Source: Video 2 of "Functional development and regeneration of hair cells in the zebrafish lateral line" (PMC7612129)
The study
The authors use electrophysiology, two-photon imaging and immunostaining in living larval zebrafish to examine how lateral-line hair cells and the afferent nerve fibres contacting them function during development and after hair cells are killed with copper.

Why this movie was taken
It belongs to the calcium imaging in untreated early-larval fish (the related figure image is from a 3 dpf fish; that the movie is the same fish is not stated). It shows one neuromast of a Tg(Myosin6b:R-GECO);Tg(NBT:GCaMP3) zebrafish under a two-photon microscope. Hair cells carry the red calcium indicator R-GECO; afferent fibres and terminals carry the green calcium indicator GCaMP3; each brightens when calcium rises. In these experiments a fluid jet pushes the cupula, which encloses the hair bundles; a neuromast holds hair cells of two opposite polarities. Stimulus times are not marked in the frames shown. Single panel; no scale bar visible. The printed clock runs from 0.0 to 329.3 s over 500 frames (about 0.66 s per frame), although the methods give 15 frames per second for calcium imaging.

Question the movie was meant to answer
Does calcium change in the hair cells and in the afferent terminals during mechanical stimulation, and if so, in which ones and when?

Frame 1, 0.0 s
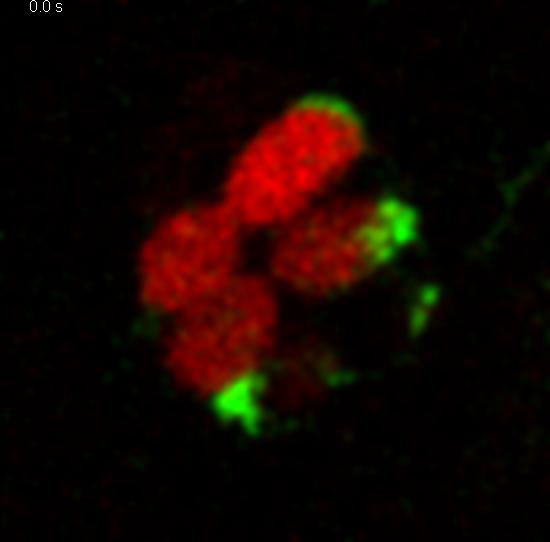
This neuromast is a small flow-sensing organ in the skin, where a cluster of hair cells passes information to afferent neurons. Pushing the cupula deflects the hair bundles. In cells of the matching polarity, this opens mechanotransduction channels at the tips, and the cells depolarise. Work in other preparations shows that CaV1.3 channels then admit calcium at the basal ribbon synapses, releasing glutamate that excites the afferent terminals. Opposite deflection closes the channels, so a push should raise calcium in only about half of the mature cells. R-GECO reports the presynaptic side and GCaMP3 the postsynaptic side, so the recording can ask which cells respond and whether their terminals follow.

Here four hair cells are clearly in the optical section, with a faint fifth probably immature or mostly out of the plane. Their inner ends converge on a small dark centre, and GCaMP3-filled terminals cup the outer, presumably basal, ends of three of them, two strongly and one as a thin rim. A thin fibre outside the cluster is probably an afferent neurite. R-GECO is brightest in the cell with the thin rim, but a single frame cannot separate high calcium from stronger indicator expression or better focus. This is therefore a reference state, not evidence of rest or response.

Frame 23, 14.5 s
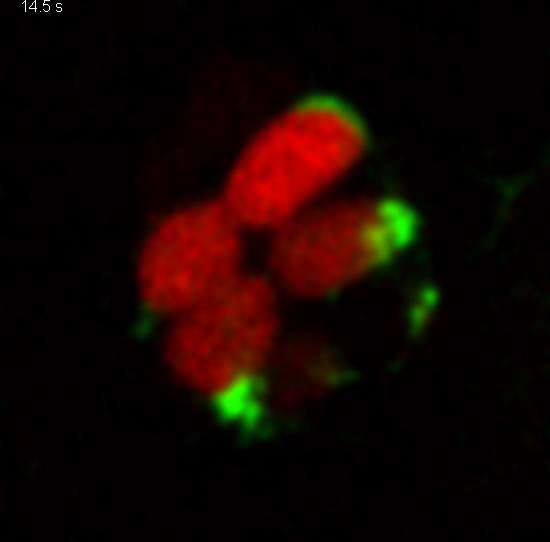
The neuromast appears to sit at a steady baseline: over 14.5 s neither the hair cells nor their afferent terminals show a calcium change that stands out from frame-to-frame flicker. The cell with the thin terminal rim keeps the strongest R-GECO signal throughout, so its brightness is not a brief response. Higher indicator expression, better focus or a sustained difference in resting calcium remain possible. The smoother signal after the first frame is probably frame averaging, which could also blunt short transients.

The two large terminals keep nearly constant GCaMP3 brightness, giving no sign of strong postsynaptic activation. This need not mean silence: in other work lateral-line afferents fire spontaneously, and GCaMP3 reports isolated spikes poorly. Either the jet has not yet acted or any response is too small to see here.

A faint GCaMP3 patch also persists beside the outer end of the fourth clear hair cell, so the earlier count of three contacted cells may be too low.

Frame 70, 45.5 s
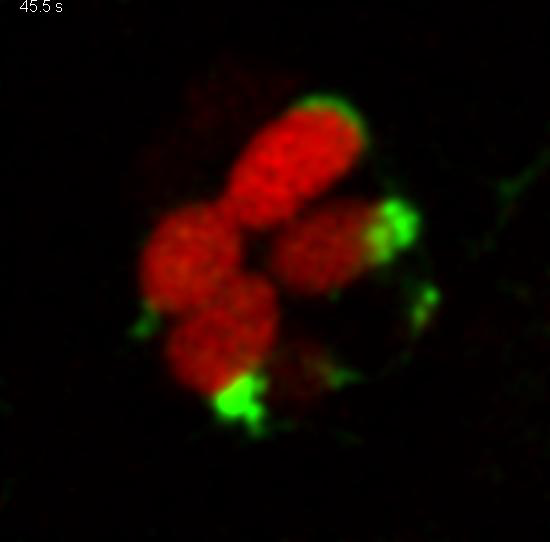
Two afferent endings are starting to respond. GCaMP3 stays level until about 40-43 s; then the large terminal beneath the hair cell between the fourth clear cell and the faint fifth fills and brightens, and from about 45 s the small ending beside the fourth clear cell begins to follow. The other large terminal and the thin rim stay level.

The likely cause is glutamate: a push that excites one polarity would open transduction channels in these two hair cells, let calcium in at their ribbons and depolarise the endings pressed against them. A subset of endings is what one-polarity excitation predicts. R-GECO in the two partner cells has not yet clearly risen. Presynaptic calcium could still be confined to the ribbons and diluted across the cell body, or the endings could be firing spontaneously.

The tissue shows no jump at this onset, only a slow sideways creep, so movement is a poor explanation. Averaging over several frames smears the onset by a few seconds, so the order of the two endings is uncertain.

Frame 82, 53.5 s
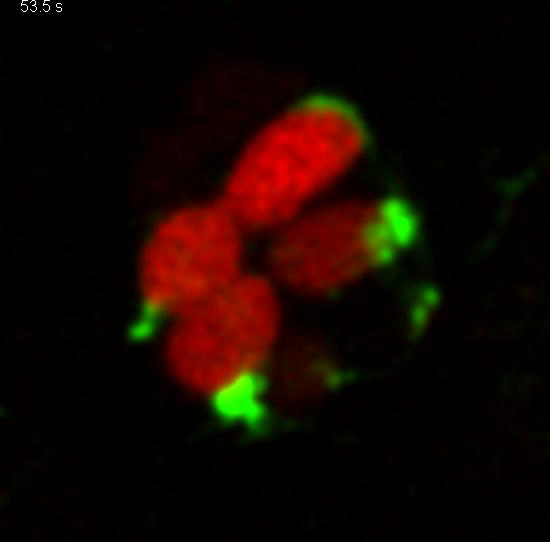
One group of hair cells and their afferent endings is now active together. GCaMP3 in the small ending beside the fourth clear hair cell climbs steeply to roughly five times its resting level by 53.5 s, and the neighbour's large terminal stays bright and fuller. R-GECO follows in both partner cells, from about 47-49 s, and is up by roughly 15% by 53.5 s. This fits excitation of one polarity: transduction depolarises both cells, calcium enters near the ribbons, and glutamate drives the endings. In other work a single afferent contacts hair cells of one orientation almost exclusively (PMC2637426), so the two endings may share a fibre, though neither can be traced here.

The hair cell opposite starts to lose a little R-GECO at about 53 s, as expected if the same push closes transduction channels open at rest in the other polarity. Its terminal and the thin rim do not clearly change.

The endings appear to lead the cell bodies by a few seconds, but this does not reverse the synapse. Bulk R-GECO must accumulate across a whole cell, whereas release needs only a local rise at the ribbons.

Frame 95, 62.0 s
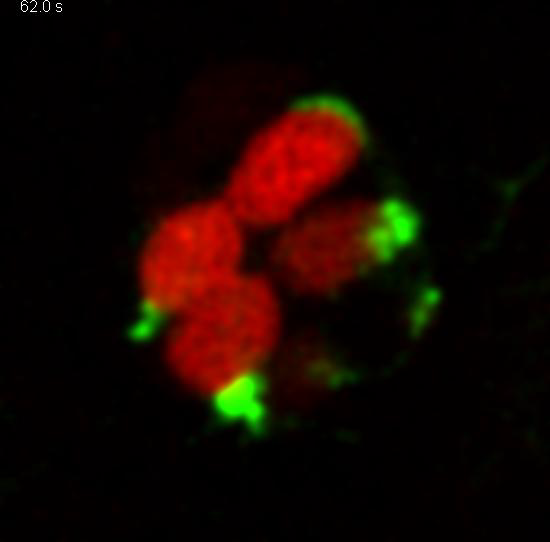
The response continues, and calcium is building up in two hair cells, not one. R-GECO in the fourth clear cell and in its neighbour climbs steadily to about 30% above its early level by around 62 s. Their endings stay strongly bright, and the small one still creeps upward. A push held in one direction would do this, with transduction channels kept partly open and calcium entry outpacing its removal.

The other two clear cells move the other way: R-GECO in the cell opposite and in the rim-bearing cell falls by several percent. Inhibitory deflection of the opposite polarity, closing channels that are open at rest, would lower calcium in this way. The opposed changes fill whole cell bodies instead of following their edges, so a shift through focus is unlikely.

The terminal rise still precedes most of the cell-body rise. Whole-cell R-GECO behaves like a slow running total of calcium entry, while GCaMP3 in a thin ending reports the release drive sooner. The order therefore remains compatible with hair-cell calcium driving glutamate release.

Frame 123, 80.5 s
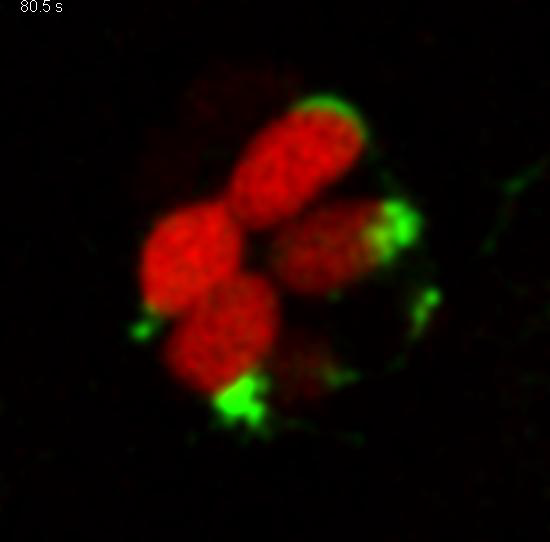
The excited pair reaches its peak and then turns, as if the push is ending. R-GECO in the neighbour tops out at about 74 s, roughly 36% above its early level, and in the fourth clear cell at about 77 s, roughly 43% above. Both have begun to fall by 80.5 s. The inhibited pair is at its lowest at the same time, about 10% down, and the cell opposite starts to recover near 77-80 s. A shared turning point in opposite directions is what release of one common deflection would produce.

The endings weaken earlier than the cells. The neighbour's large terminal has declined a little from its best level near 57 s, and the small ending peaks near 65 s and loses close to half its gain by 80.5 s. In other work afferent calcium adapts strongly during a held deflection because glutamate release is depressed and postsynaptic mechanisms adapt (PMC7612133), so an ending can fade while its hair cell still fills with calcium. That probably explains the mismatch here, followed by the end of the stimulus.

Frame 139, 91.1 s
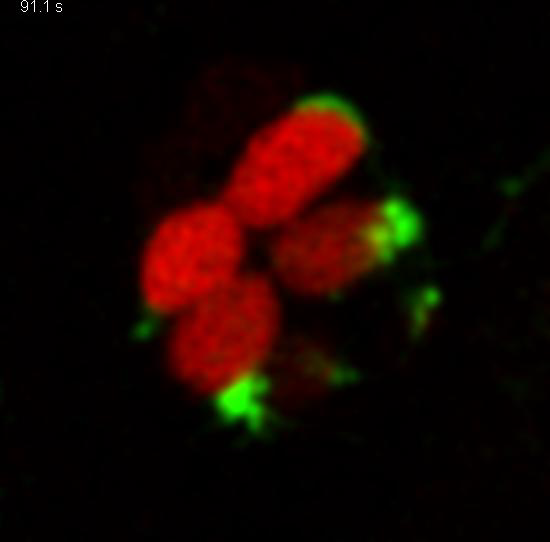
The neuromast is recovering from its first response. R-GECO declines gradually in the fourth clear cell and its neighbour as calcium is pumped out and buffered, so the fourth cell is no longer holding its raised level. GCaMP3 falls faster in their endings: the small one keeps dropping, with a decay constant of roughly 11 s on the printed clock, and the large one shrinks toward its resting outline. With calcium entry over, the endings lose their glutamate drive well before the hair-cell bodies finish clearing.

The two inhibited cells rebound. R-GECO rises back in the cell opposite and more slowly in the rim-bearing cell, as would happen when channels open at rest reopen after an inhibitory push.

The base of the cell opposite briefly goes a little above its earlier level, near 87 s. In other work some hair cells release a burst of glutamate when the cupula returns to rest (PMC6325263). A small rebound of this kind is possible, but its terminal shows no clear matching rise at that moment.

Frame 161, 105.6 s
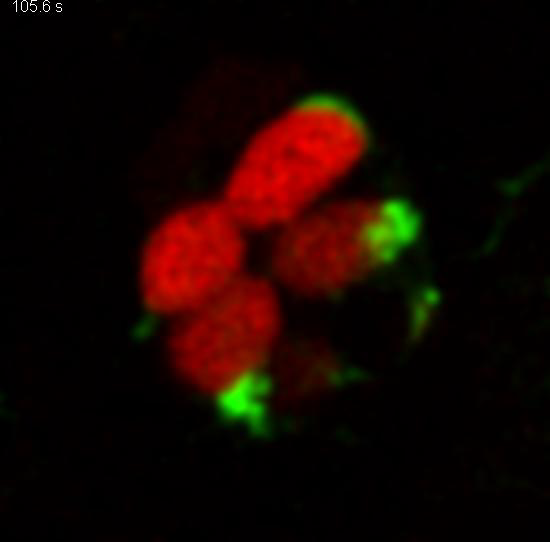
The neuromast returns close to rest. GCaMP3 in the fourth clear cell's small ending and in the neighbour's large terminal is back at its starting level by about 100 s. R-GECO in both hair cells continues its slow decline, and the fourth cell settles still above where it began, so calcium is either cleared slowly or has found a slightly higher resting balance. The cell opposite is back near its early level, and the rim-bearing cell keeps recovering gradually with no change in its rim. No new response begins.

The difference in speed says something about the two sides of the synapse: thin endings lose calcium quickly once release stops, while large hair-cell bodies take longer to empty.

One afferent ending, between the opposite terminal and the faint fifth cell, persists beside a dark gap with no clear hair cell. It did not brighten in the earlier response. Its partner probably lies above or below the plane or expresses little R-GECO, so this terminal cannot be paired with a presynaptic signal here.

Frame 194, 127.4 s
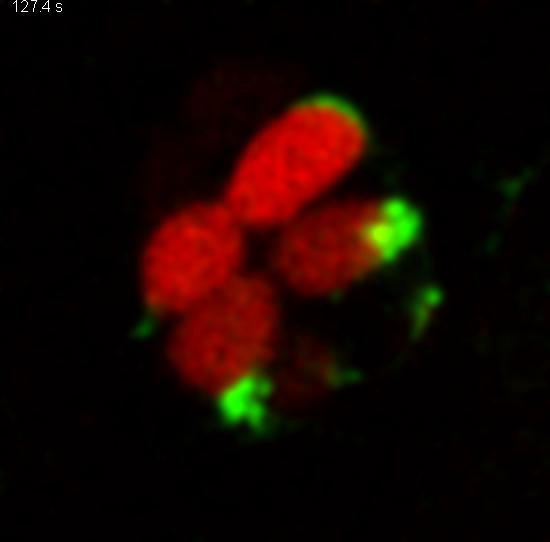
The opposite polarity now appears to respond. From about 122 s R-GECO rises at the base of the hair cell opposite the fourth clear cell, and GCaMP3 rises with it in the terminal lobe pressed against that base, up by about 40% by 127.4 s. The cell body has only begun to brighten. Local calcium entry at the ribbon synapses, with glutamate exciting the apposed ending, fits this pattern. The outer lobe brightens less and shows little R-GECO, so bleed-through is an unlikely cause. The averaged frames cannot show which side rose first.

This is the mirror image of the first response. The cell that dimmed while the fourth clear cell and its neighbour were excited is now the excited one, and their two endings stay at rest. A push in the reverse direction, about 80 s after the first, would select exactly these cells. The rim-bearing cell, which also dimmed before, is slowly gaining R-GECO, though part of that began earlier as recovery, and its rim does not follow.

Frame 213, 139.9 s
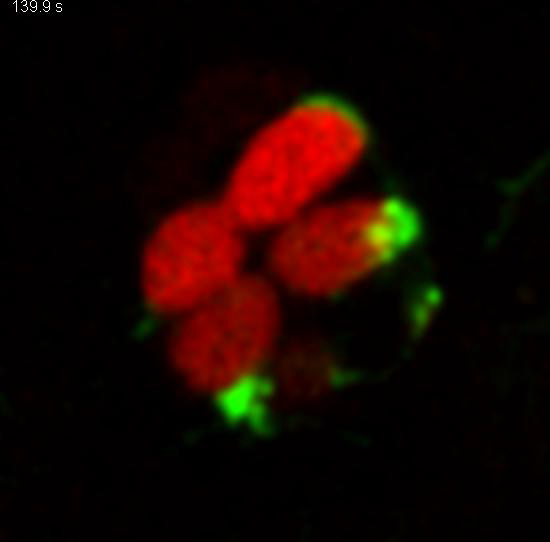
The response of the hair cell opposite the fourth clear cell develops from its synaptic end into the whole cell. R-GECO at the base stays high while the body climbs to nearly 30% above its level before the push by 139.9 s. Calcium entering at the base and at the bundle would accumulate like this while the deflection lasts.

The terminal behaves differently: GCaMP3 in the lobe against the base peaks at about 129 s and loses roughly half its gain by 139.9 s, although its hair cell is still filling with calcium. Opposite changes on the two sides are expected if release is depressed or the afferent adapts during a held push, as other work found for afferent calcium here (PMC7612133). They do not need a focus change.

The rim-bearing cell keeps gaining R-GECO modestly, and the neighbour of the fourth clear cell slips slightly lower, so the two groups again move apart.

Thin processes run faintly between neighbouring endings, including from the rim toward this large terminal. These probably belong to afferent branches, but one section cannot show whether the endings share a neuron.

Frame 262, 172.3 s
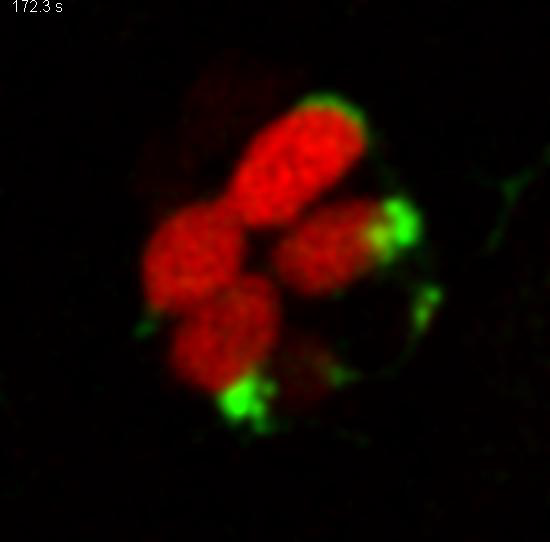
The second response peaks and ends. R-GECO in the body of the cell opposite the fourth clear cell reaches its maximum at about 154 s, nearly 50% above its level before the push, and the rim-bearing cell tops out near 158 s, about 13% above its own. The fourth clear cell and its neighbour sit slightly low at that time. The base of the cell opposite then loses R-GECO steeply between about 155 and 162 s, ahead of the body. This is how the end of a push should look: calcium entry at the synaptic end stops first, and the cell body empties afterwards.

Its terminal lobe has already adapted to near its resting GCaMP3 level, so the drop in presynaptic calcium adds little further change. The fourth clear cell's neighbour recovers a little R-GECO by 172.3 s, as expected after an inhibitory deflection.

A fine process continues to curve around the dark gap, apparently linking the ending there with the one beside the faint fifth cell. One afferent may supply both, as lateral-line afferents commonly contact several hair cells, though continuity is not proven.

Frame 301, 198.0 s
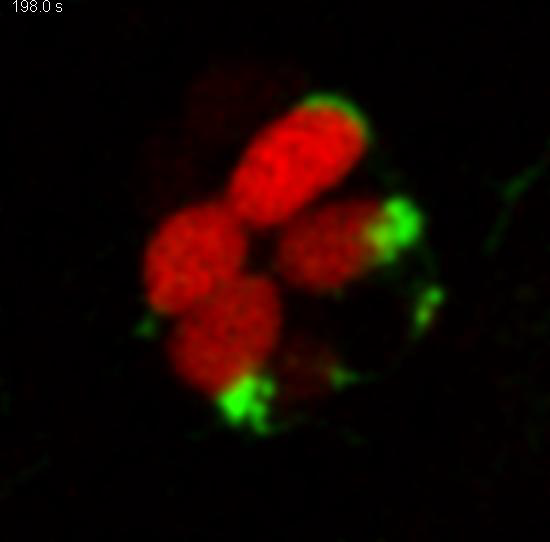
The hair cell opposite the fourth clear cell is clearing the calcium of its last response. Its R-GECO falls across the whole cell body, with a decay constant of roughly 30 s on the printed clock, and is close to its earlier resting level by 198.0 s. Its afferent terminal stays near rest throughout. A fall this smooth after excitation is better explained by pumping and buffering than by an inhibitory push, which should also have raised calcium in the opposite polarity. The fourth clear cell does not rise in this interval, and its neighbour only drifts up slightly.

The rim-bearing cell loses its smaller gain more slowly and stays bright. Uniform bleaching cannot account for the decline, since the cells differ and the faint fifth does not fade.

The terminal's inner lobe is slightly brighter around 181-185 s, but this is brief and no larger than the usual flicker. No hair cell and ending respond together here, so the neuromast is resting between responses.

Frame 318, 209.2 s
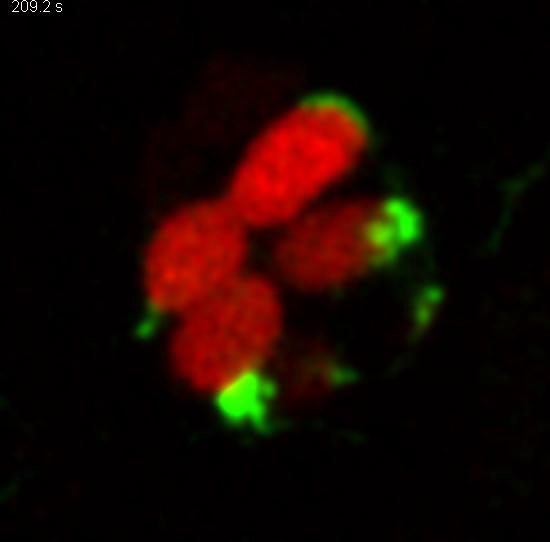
The first pair of cells is being excited again. The hair cell beside the fourth clear cell and its large afferent terminal are nearly steady until about 204 s. Then GCaMP3 fills the terminal steeply, and R-GECO rises along the contact and begins to rise in the cell body, by about 10% at 209.2 s. Calcium entering near the ribbons, with glutamate exciting the apposed ending, explains a change that starts at the contact.

The small ending beside the fourth clear cell starts to brighten at the same time, to roughly twice its resting GCaMP3 by 209.2 s, while the fourth cell's body has not yet clearly followed. The opposite terminal's inner lobe and the rim stay level. The same two endings responded together at about 43-45 s, so a shared preferred direction now has strong support, and a shared afferent is possible.

The apparent merging of the terminal's lobes is what brightening would do to an already bright structure, and tissue position changes too little at this onset to explain it. A repeat of the first push is the likely cause, about 80 s after the opposite group responded.

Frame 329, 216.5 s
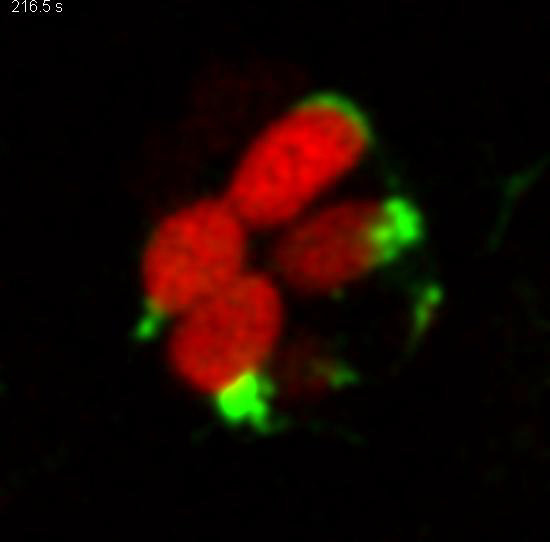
The response spreads from the contacts into the cell bodies. R-GECO in the hair cell beside the fourth clear cell climbs to more than 20% above its level before the push by 216.5 s, and the fourth clear cell begins to follow from about 211-214 s. Both endings stay active: the large terminal holds its bright GCaMP3 signal, and the small ending climbs further, to more than three times its resting level. Persistence on both sides of the synapse fits a maintained deflection, during which transduction continues to feed calcium into the cells.

The GCaMP3 patch overlapping the faint fifth cell also brightens, as it did weakly in the first response, so an afferent there probably shares this direction. Its hair cell gives too little R-GECO to test.

The cell opposite and the rim-bearing cell are starting to dim, again the reverse of the excited pair. The ending beside the dark gap stays level, which argues against a general shift bringing more afferent membrane into the section.

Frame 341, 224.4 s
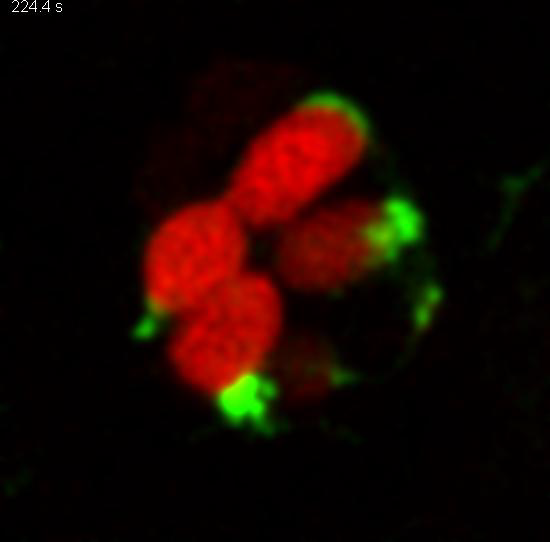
The fourth clear hair cell and its neighbour are both accumulating calcium. R-GECO across their cell bodies rises steadily through 224.4 s, with the neighbour ahead, while the rim-bearing cell and the cell opposite lose signal. Opposed changes in two pairs of cells are what a single push should cause in a neuromast with two polarities: channels open in one group and channels open at rest close in the other.

The afferent endings of the excited pair are at a plateau. The small one reaches its peak near 221 s and the large one is slightly below its own, so their strong phase came before the cell bodies filled. The same order appeared in the first response, and it is expected when endings follow fast release at the ribbons while whole-cell R-GECO adds up slowly. It is not evidence against hair-cell calcium driving release.

The neighbour's large terminal stays bright because the deflection probably still continues; a decay is not yet expected.

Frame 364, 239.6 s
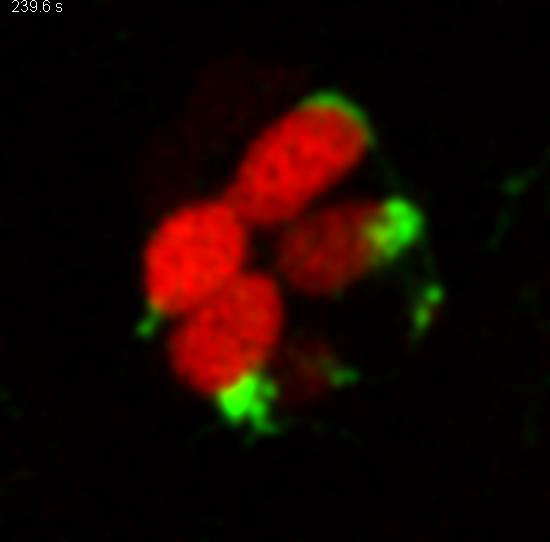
The response of the excited pair reaches its maximum. R-GECO peaks in the neighbour at about 234 s, some 40% above its level before the push, and in the fourth clear cell at about 240 s, some 35% above. The few seconds between them repeat the order of the first response, when the neighbour also peaked first. The neighbour's slight slip by 239.6 s therefore does not separate the two cells; it is the earlier turn of a shared response.

Their endings are already weakening. The small one loses more than half its gain by 239.6 s, and the large terminal starts to fall after about 235 s. Adaptation of release and of the afferent probably causes the early part of this, and the end of the push the last few seconds.

The rim-bearing cell and the cell opposite are at their low point, each about 10% below its level before the push, as closure of channels open at rest would produce.

Between the rim and the opposite terminal a fine afferent process remains visible. It may link endings of one afferent, but it shows no clear transient of its own.

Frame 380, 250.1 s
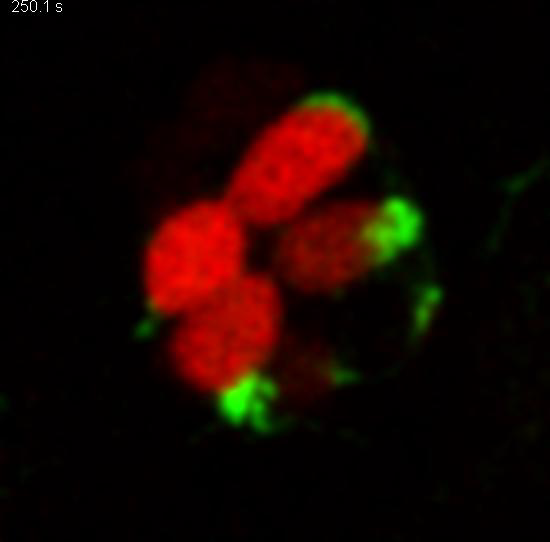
The excited pair is now recovering. R-GECO falls steadily in the hair cell beside the fourth clear cell and begins a slower fall in the fourth clear cell itself, as calcium clearance overtakes entry. Their endings drop at the same time: GCaMP3 in the small one loses about a third between 239.6 and 250.1 s, and the large terminal dims toward its resting level, so its separate lobes become visible again. Reduced glutamate release explains both sides declining together.

The distinct rise that should precede such a decline came between about 204 and 240 s, so this is the off phase of that response and not a change of section. The thinner outline of the large terminal is the reverse of its filling at about 205 s.

The rim-bearing cell stops dimming and begins to recover slightly, and the cell opposite stays near its resting level. After an inhibitory push ends, reopening of channels open at rest would allow this. Neither shows a clear rebound in its terminal.

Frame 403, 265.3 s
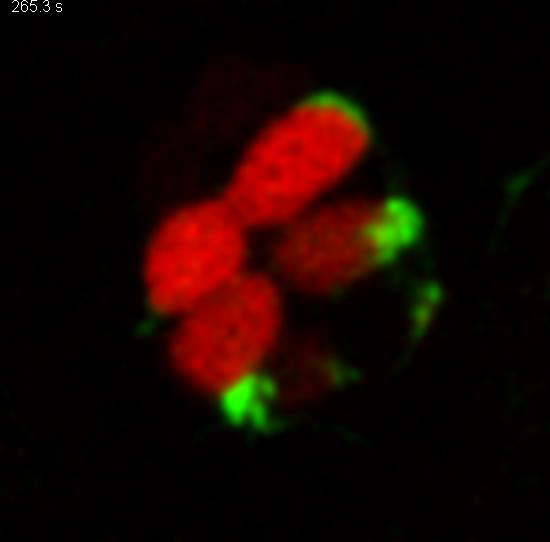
The neuromast goes back toward rest. GCaMP3 in the fourth clear cell's small ending reaches its resting level by about 260 s, and the neighbour's large terminal is close to it. R-GECO in both hair cells keeps declining slowly, so calcium in the cell bodies again outlasts activity in the endings. This repeats the recovery seen after the first response.

The terminal lobe against the base of the cell opposite is a little brighter at about 260-264 s and back down by 265-267 s. The change is small, similar to the flicker seen there at other quiet times, and R-GECO at that base stays level. Spontaneous glutamate release could produce such a signal, since lateral-line hair cells are spontaneously active during development (PMC9112283), but here it cannot be told from noise.

The rim-bearing cell recovers slightly while the other two cells decline, so bleaching does not explain the fall.

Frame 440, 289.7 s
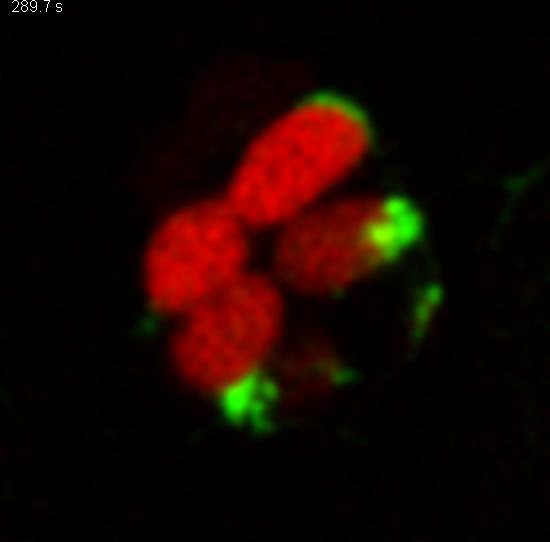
The cell opposite the fourth clear cell is excited a second time. The contact with its afferent terminal only flickers until about 283 s; then R-GECO at its base and GCaMP3 in the lobe against it rise together, and by 289.7 s the base has gained about 50% and the lobe about 25-30%. The cell body is only beginning to follow. Calcium entry at the ribbons, with glutamate exciting the apposed ending, explains this, and it is the same sequence as at 122-127 s.

The timing supports an external push. Responses have now begun at about 43, 122, 204 and 283 s, roughly 80 s apart and alternating between the two groups of cells. In other work spontaneous calcium events in developing hair cells are not coordinated between cells (PMC9112283), so spontaneous activity should not give this rhythm.

The rim-bearing cell starts to gain R-GECO again. The fourth clear cell and its neighbour continue their slow decline, and their endings stay at rest.

